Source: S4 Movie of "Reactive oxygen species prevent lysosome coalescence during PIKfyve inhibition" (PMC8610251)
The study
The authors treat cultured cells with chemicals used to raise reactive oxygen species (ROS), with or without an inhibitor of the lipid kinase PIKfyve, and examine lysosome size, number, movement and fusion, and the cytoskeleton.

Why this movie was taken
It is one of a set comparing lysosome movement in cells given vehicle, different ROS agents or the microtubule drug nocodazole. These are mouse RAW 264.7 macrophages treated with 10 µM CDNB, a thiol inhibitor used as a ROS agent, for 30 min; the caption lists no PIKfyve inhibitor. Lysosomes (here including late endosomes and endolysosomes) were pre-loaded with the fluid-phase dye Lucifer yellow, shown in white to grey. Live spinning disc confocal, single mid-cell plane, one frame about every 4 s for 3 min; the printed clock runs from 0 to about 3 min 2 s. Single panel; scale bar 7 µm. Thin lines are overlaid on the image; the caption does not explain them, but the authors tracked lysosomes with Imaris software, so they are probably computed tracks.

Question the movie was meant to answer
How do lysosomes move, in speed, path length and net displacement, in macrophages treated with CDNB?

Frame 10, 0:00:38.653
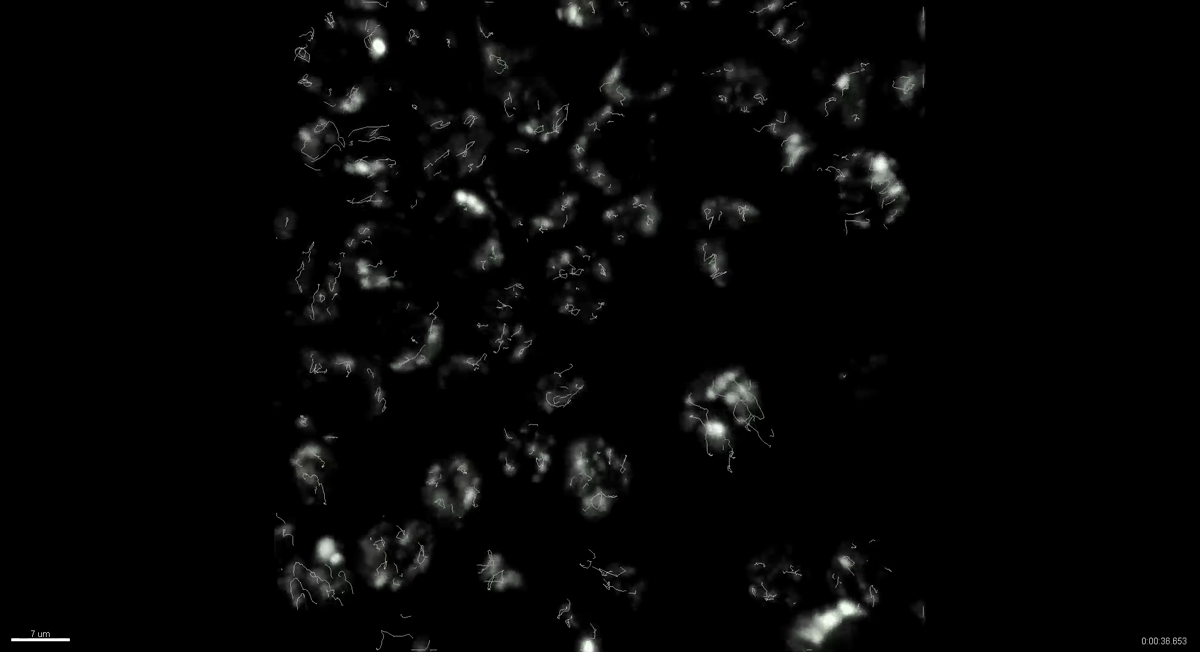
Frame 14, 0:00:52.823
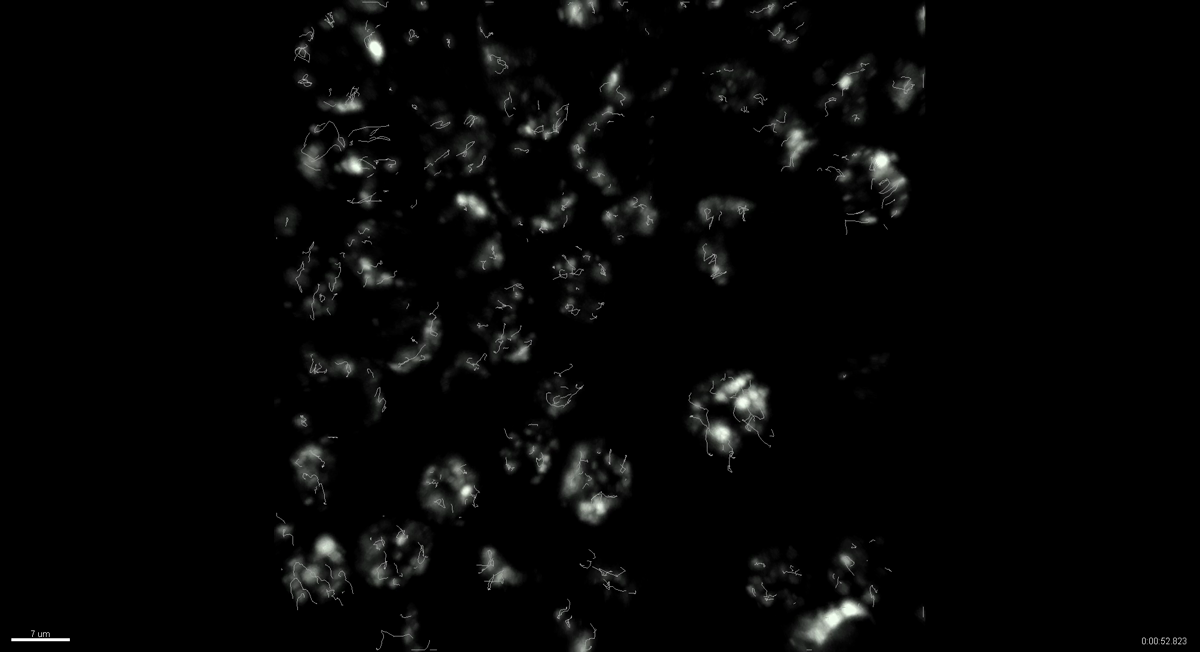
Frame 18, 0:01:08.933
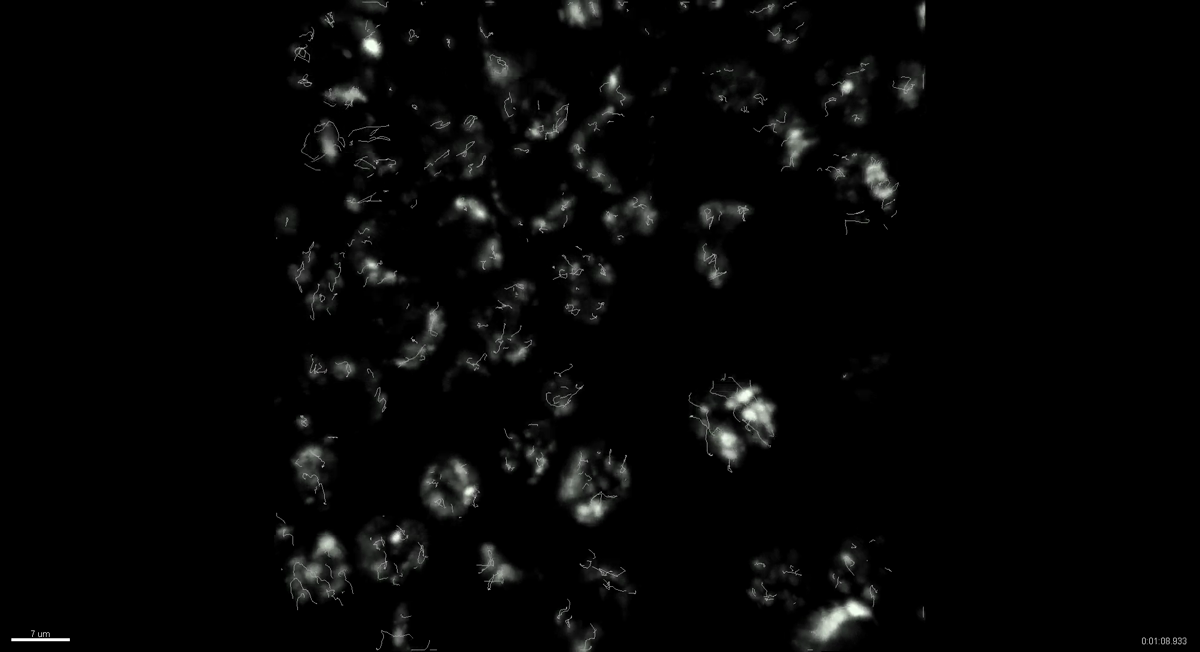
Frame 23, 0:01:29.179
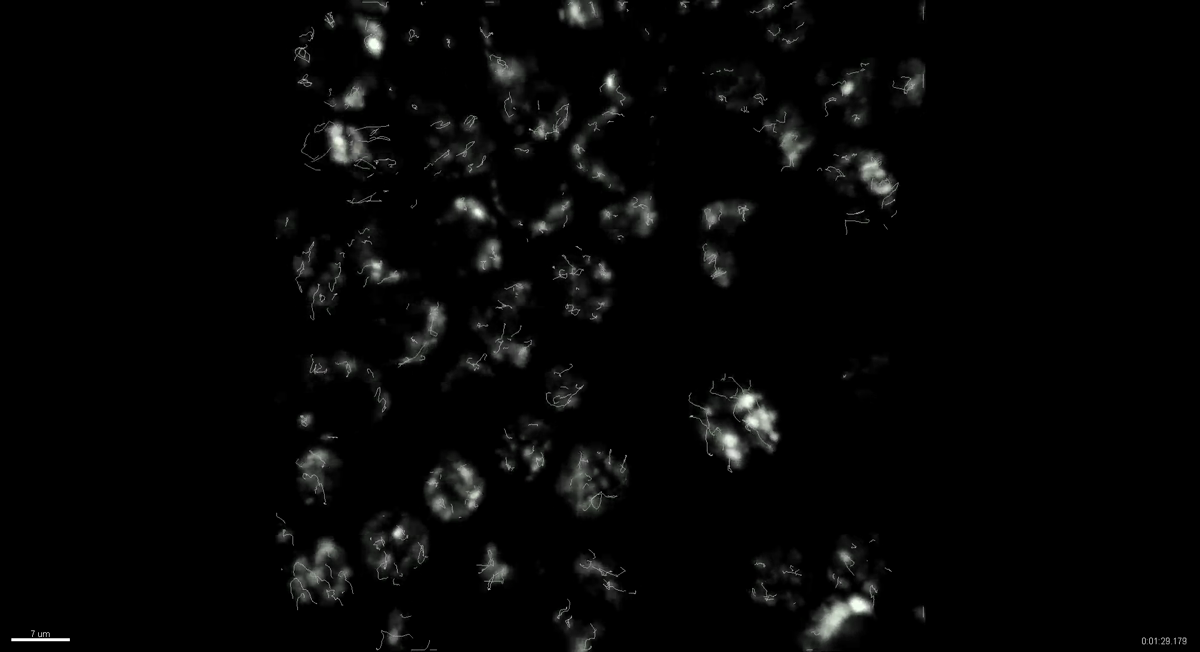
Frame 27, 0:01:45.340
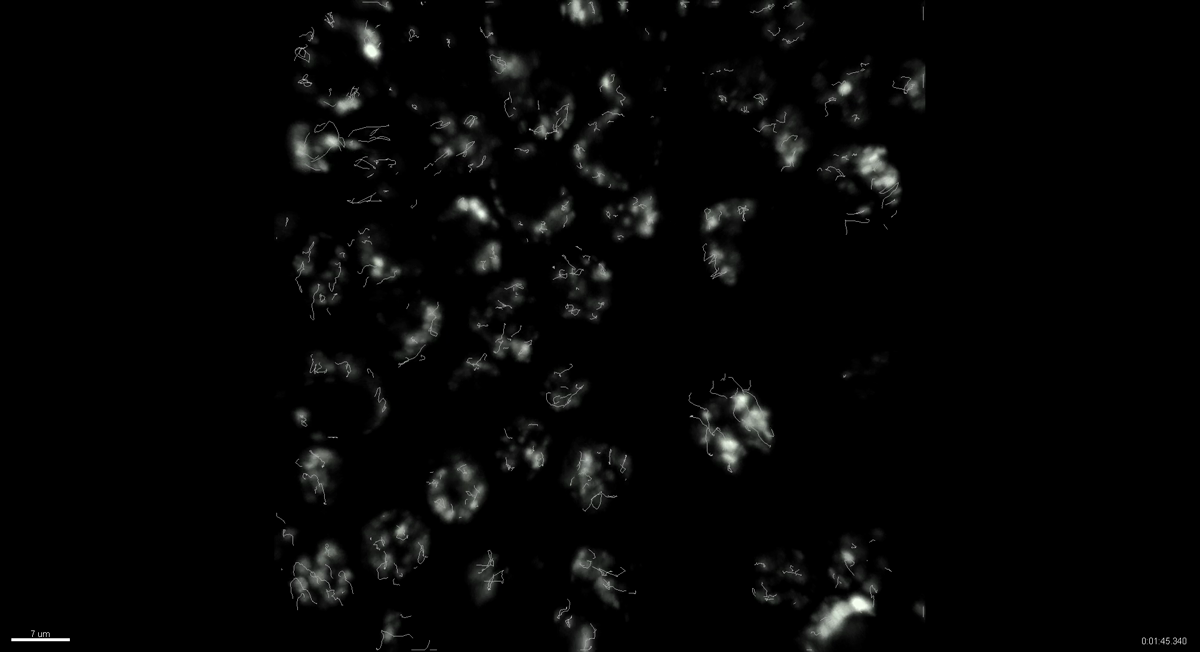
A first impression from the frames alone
One macrophage repeatedly circulates its whole lysosome cluster around its periphery, always in the same sense. Seen: the cluster sweeps outward near 0:30, 1:35 and 2:44, about 65-70 s apart. It passes along the far side of the loop and twice returns to nearly its start. It spreads into haze or an arc on arrival and packs into one bright oval on return (frames 33-40). The second and third sweeps both send a leading group and then a trailing one. Known: kinesin and dynein shuttle lysosomes along microtubules, and circulating blebs or cortical contraction waves occur in other cells. Inference: a fixed sense of turning and group spreading and repacking fit cytoplasm carried by a travelling lobe or contraction wave better than independent motor runs. Lysosomes would then be passive tracers of a cortical oscillator, possibly released by redox stress. It is one cell with fewer than three full cycles, so neither a true period nor a CDNB effect is established.

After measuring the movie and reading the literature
Oscillating macrophage carries its lysosomes in bulk
In one macrophage treated with CDNB, the lysosomes surged together to one side of the cell and drifted back about every 65-69 seconds, for two full cycles; motion of the cell body is the likeliest cause, but the cell outline and the cytoskeleton were not imaged.

First, what could not be tested. The movie shows only lysosomes, in one plane, for three minutes. No outline, actin, myosin or microtubule signal exists for this cell, so why its lysosomes move is untested. One expected control also goes against the obvious account: nocodazole, which should cause most wobbling, shows no raised bulk motion in its movie, nor does rotenone.

What is seen is one cell, in one CDNB movie, over two full intervals. Its lysosomes surge together to the left within a few frames, form a crescent or bright oval, and drift back more slowly. The left lobe fills from near zero at frames 8, 24 and 41, about 65 and 69 s apart. Bulk speed over the cell is 0.131 um/s, against 0.0265 elsewhere in the movie. Blocks faster than 0.06 um/s number 13 of 252 here and none in five other movies, and a control shift was recovered in all six.

The first reader's claim must be narrowed. Only one loop is clean; a second, with the same sense, contains a tracking jump; the incomplete first segment turns the other way. The return passes through the cell middle rather than along the periphery. Total signal in the plane varies nearly threefold, so the cluster is not followed whole.

Cell-body motion, by contraction, lobe filling or rocking, explains this best, at about 70%. Motors on a curved bundle and overlapping cells remain possible. A neighbouring patch moves with similar timing, but the match is borderline against unrelated patches and the patch was chosen by eye.

Weaker bulk motion is higher in the CDNB and MCB movies (20% and 23% of blocks above 0.035 um/s) than in two vehicle, one rotenone and one nocodazole movie (0-2.4%). With one movie per drug and blocks that are not independent, this is only a lead.

The authors already describe wobbling that moves lysosomes in bulk in macrophages depolymerized for microtubules, and call it an oscillating effect. They do not time it or link it to CDNB; Fig 7 shows averages only. RhoA/ROCK-dependent contractions after microtubule loss are known in other round cells (PMC2705188). What is left as new is small: two timed intervals and an asymmetric stroke in one CDNB cell, and a caution that averaged lysosome speed can include motion of the whole cell.

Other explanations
1. Rocking or rolling of a weakly attached round cell with no cortical oscillator (about 28%, inside the 70% above). For: strong changes of in-plane signal; the authors' word is 'wobbling'. Against: fast out, slow back and crescent filling in frames 25-28 look more like a filling lobe.
2. A travelling bleb that circles the edge (about 10%, inside the 70%). For: two closed loops of the same sense. Against: only one clean loop, opposite first segment, return through the middle.
3. Motor-driven group transport along a curved microtubule bundle (about 12%). For: 0.3-0.45 um/s is within motor range (established knowledge). Against: the mass moves and reshapes together; no such group motion in the five other movies. Not excluded, since the outline is unseen.
4. Overlapping cells read as one, or a dividing or dying cell (about 15%). For: the field is crowded and the right group separates by frames 33-40. Against: the left body alone repeats the stroke.
5. Display or tracking artefact (about 3%). Against: seen in raw frames without using tracks.

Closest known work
PMC8610251, source (opened in passages): bulk wobbling or oscillation of lysosomes in RAW cells, stated for nocodazole. Left as new here: two timed intervals and the fast-out, slow-back stroke in one CDNB cell, and the fact that the posted nocodazole movie shows no raised bulk motion by our measure.
PMC2705188 (opened in passages): nearest outside paper. Microtubule depolymerization causes RhoA/ROCK-dependent cortical contractions in non-adhering and mitotic cells. Differs: nocodazole, other cells, no lysosomes. It cites Pletjushkina 2001 (cortical oscillations after microtubule depolymerization) and Paluch 2005 (shape oscillations in cells and fragments); I saw these as titles only, and a guessed id for Paluch failed.
PMC9395190 (opened in passages): oscillating myosin-driven dipoles in 3T3 cells in 3D, about 11 min under nocodazole; about ten times slower.
PMC2808253, PMC10778383 (search openings only): blebbing in nocodazole-treated T cells; induced blebbing in HT1080 cells.

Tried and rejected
Integer block matching was biased to zero in dim movies, though it gave the same ordering; replaced by masked, sub-pixel matching with an injected-shift control. The optical-flow run gave no output. Neighbour synchrony was borderline against 136 series from other patches. A 50-95 s band search found 1.2% of 332 points in CDNB and none in the other five, but its amplitude cut favours bright movies and the points were not mapped, so no cell count is drawn. Montages of four other CDNB regions, including the neighbour above, show brightening, turning and shape change, not a clear repeat of the large sweep.

